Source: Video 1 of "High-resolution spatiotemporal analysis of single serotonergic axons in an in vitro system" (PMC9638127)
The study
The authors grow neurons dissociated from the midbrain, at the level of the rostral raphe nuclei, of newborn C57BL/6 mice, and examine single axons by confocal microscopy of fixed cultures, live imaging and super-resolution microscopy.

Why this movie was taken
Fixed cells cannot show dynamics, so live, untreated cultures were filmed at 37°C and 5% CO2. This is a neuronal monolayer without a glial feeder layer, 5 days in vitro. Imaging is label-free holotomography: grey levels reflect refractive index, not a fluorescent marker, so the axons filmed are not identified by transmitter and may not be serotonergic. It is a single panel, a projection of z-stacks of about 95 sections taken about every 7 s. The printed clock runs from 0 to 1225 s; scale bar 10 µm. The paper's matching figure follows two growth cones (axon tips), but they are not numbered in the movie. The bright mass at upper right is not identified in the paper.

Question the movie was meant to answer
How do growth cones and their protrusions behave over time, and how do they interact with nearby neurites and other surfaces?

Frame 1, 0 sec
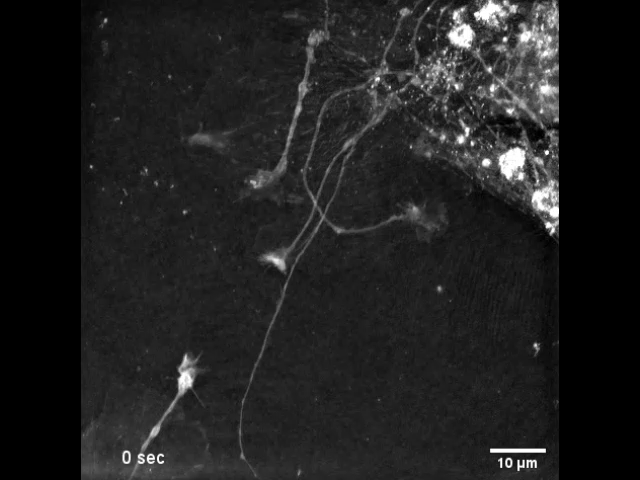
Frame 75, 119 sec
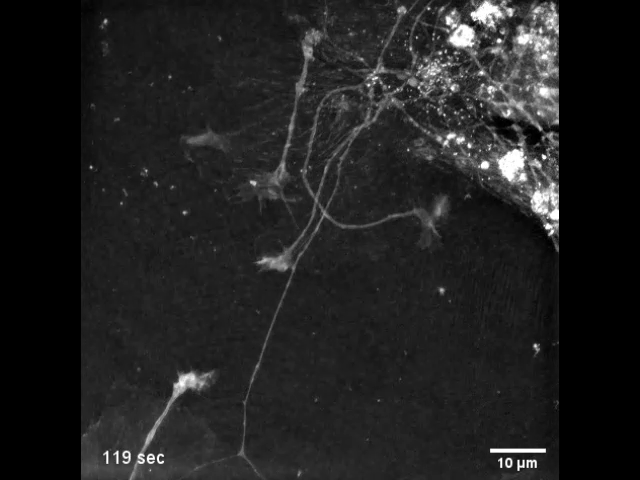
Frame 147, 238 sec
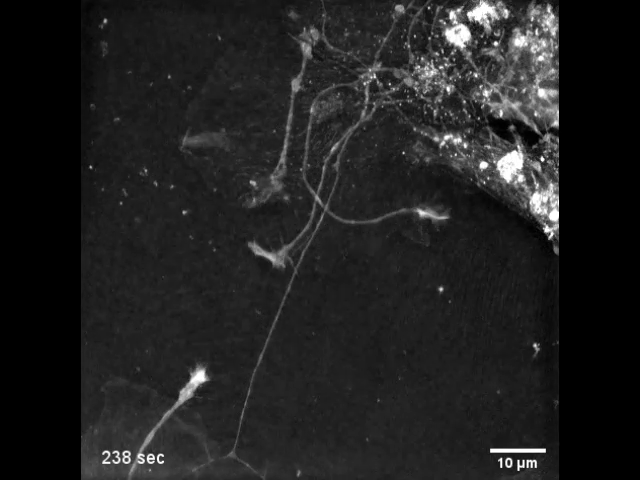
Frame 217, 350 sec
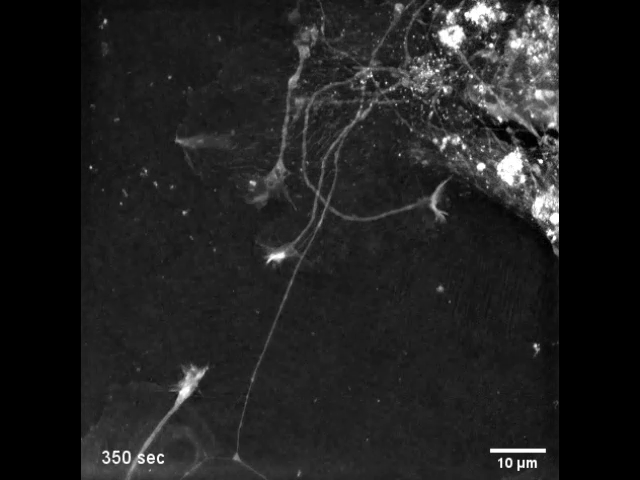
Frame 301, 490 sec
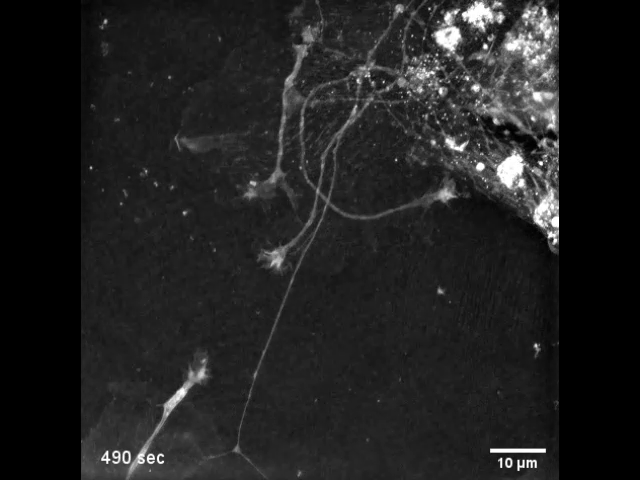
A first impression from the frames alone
A loose granule cloud becomes a radial rosette while it travels with the hub. At the start the granules form an irregular cloud, and in the early frames (to about 350 s) dots also outline a dim smooth oval next to it. From roughly 690 s the cluster looks like a starburst, with dots aligned in spokes around one centre, and it keeps this shape to the end while shifting about 5 µm with the hub. The notes record the shift but not the reorganisation. From other work, lysosomes, endosomes and lipid droplets gather on radial microtubules near the centrosome. The inference is that this is the juxtanuclear centre of a flat cell, that the dim oval is its nucleus, and that the cell is repolarising as it moves. If so, the 'hub' of neurites sits on or beside a migrating cell's centrosomal region. A change in focus or viewing height within the projection could also make the pattern look more radial.

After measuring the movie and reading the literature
A granule cloud rounds up without measurable spokes
One patch of bright granules moves about 4-6 micrometres with nearby nerve fibres and becomes somewhat better outlined, but no measurement shows it changing from a disordered cloud into a spoked rosette between the start and the end.

A patch of bright granules lies beside a point where several neurites meet. The first reader saw it turn from a loose cloud into a spoked rosette while travelling. This is one cluster in one movie, and no other movie has a comparable object.

The decisive tests cannot be run: single z-planes, and labels for nucleus, microtubules and centrosome. The test that can be run went against the transition. Comparing the time after 690 s with the time before 350 s, none of three measures of radial order rises detectably. The sensitivity is limited. Artificial radial smearing of real frames shows that new streaks of about 0.4 um would be found, but the neighbour test would miss many narrow spokes or spokes holding under half the granules. One result favours the first reader: streak direction becomes more radial from 350-690 s to 690-1100 s (p 0.03, uncorrected). However, it was similarly radial at 120-350 s and the bias is gone after 1100 s, so the rosette is neither new nor kept to the end.

The travel is real. Hub, cluster, a pale blob, a bright body and the big mass, 5 of 5 near the hub, move left 3.9-5.7 um, while debris stays within about 1 um. Three features further away take other paths, so the field is not moving as one sheet. A faint lamella left of the hub advances about 3.3 um, protruding and withdrawing. That granules and lamella belong to one cell, or that it carries the hub, is untested.

The outline changes modestly. Granule signal outside the cluster falls relative to inside, ratio 1.46 to 2.06, in 5 of 8 directions, by an amount that depends on the chosen centre, and the cluster becomes more even around its centre after 900 s. Its area does not shrink and granules do not drift inward. By eye, overlapping strands and stray granules thin out, which would make the cluster look like a starburst; local height change could do the same.

The dim oval is a set of dark gaps between crossing strands, with no closed outline. A perinuclear organelle cloud is plausible and ordinary, and holotomography shows such organelles, but centrosome, nucleus and repolarisation are untested. The paper discusses only the growth cones, and Figure 6 crops most of this area.

Verdict: travel confirmed, modest rounding partly confirmed, cloud-to-rosette change not supported.

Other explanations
1. True rounding or re-ordering of an organelle cloud around a centrosome. For: outline ratio 1.46 to 2.06, azimuthal variation falls; temporary streak rise after 690 s; movement towards the advancing front; such clouds are known. Against: no start-to-end rise in 3 of 3 measures, streak bias gone after 1100 s; no inward movement, area not smaller; no markers. About 30%. 
2. Local change in cell height or viewing depth seen through the projection. For: depth is hidden. Against: only that whole-field noise and contrast are unchanged, which does not test a local change. About 10%; may also contribute to the leading account. 
3. Fine processes read as spokes. For: thin, roughly vertical strands appear below the cluster from about 730 s. Against: they lie outside the granule disc. About 5% as sole cause. 
4. Dim oval is the nucleus: not supported, as no closed outline is seen, not excluded.

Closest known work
Nearest: PMC3692517 (passages opened): lipid droplets held in one dense cluster near the microtubule organising centre and dispersing over minutes on stimulation. Same: one juxtanuclear cluster changing over minutes. Differs: Plin1-expressing cell lines, fluorescent label, dispersal. Left as new here: only an unlabelled n = 1 cluster moving with a neurite hub. 
PMC4930482 (passages opened): relatively immobile perinuclear cloud of endosomes and lysosomes; labelled, not travelling. 
PMC6922317 (passages opened): holotomography shows lipid droplets, late endosomes and organelle rotation; no rosette. 
PMC7348834, PMC3009746 (abstracts only): centrosome position and migration. PMC7076157 (abstract only): glia and growth cone interactions.

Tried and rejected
My first draft said three measures with positive controls excluded spokes. The gradient index then had no control, and the pair test had been tried only on perfect spokes. Added: radial smear of real frames, circular-shift tests and shifted centres, and partial spokes. Result: new elongation of about 0.4 um is excluded start to end, many-spoked rows of dots are not. The statement that tidying was confined to the lower side was also too strong: the outer ring falls to the NE and E as well. Also dropped: the high centre value in radial profiles, since the tracker settles on bright dots. One script returned no output and was rerun smaller.

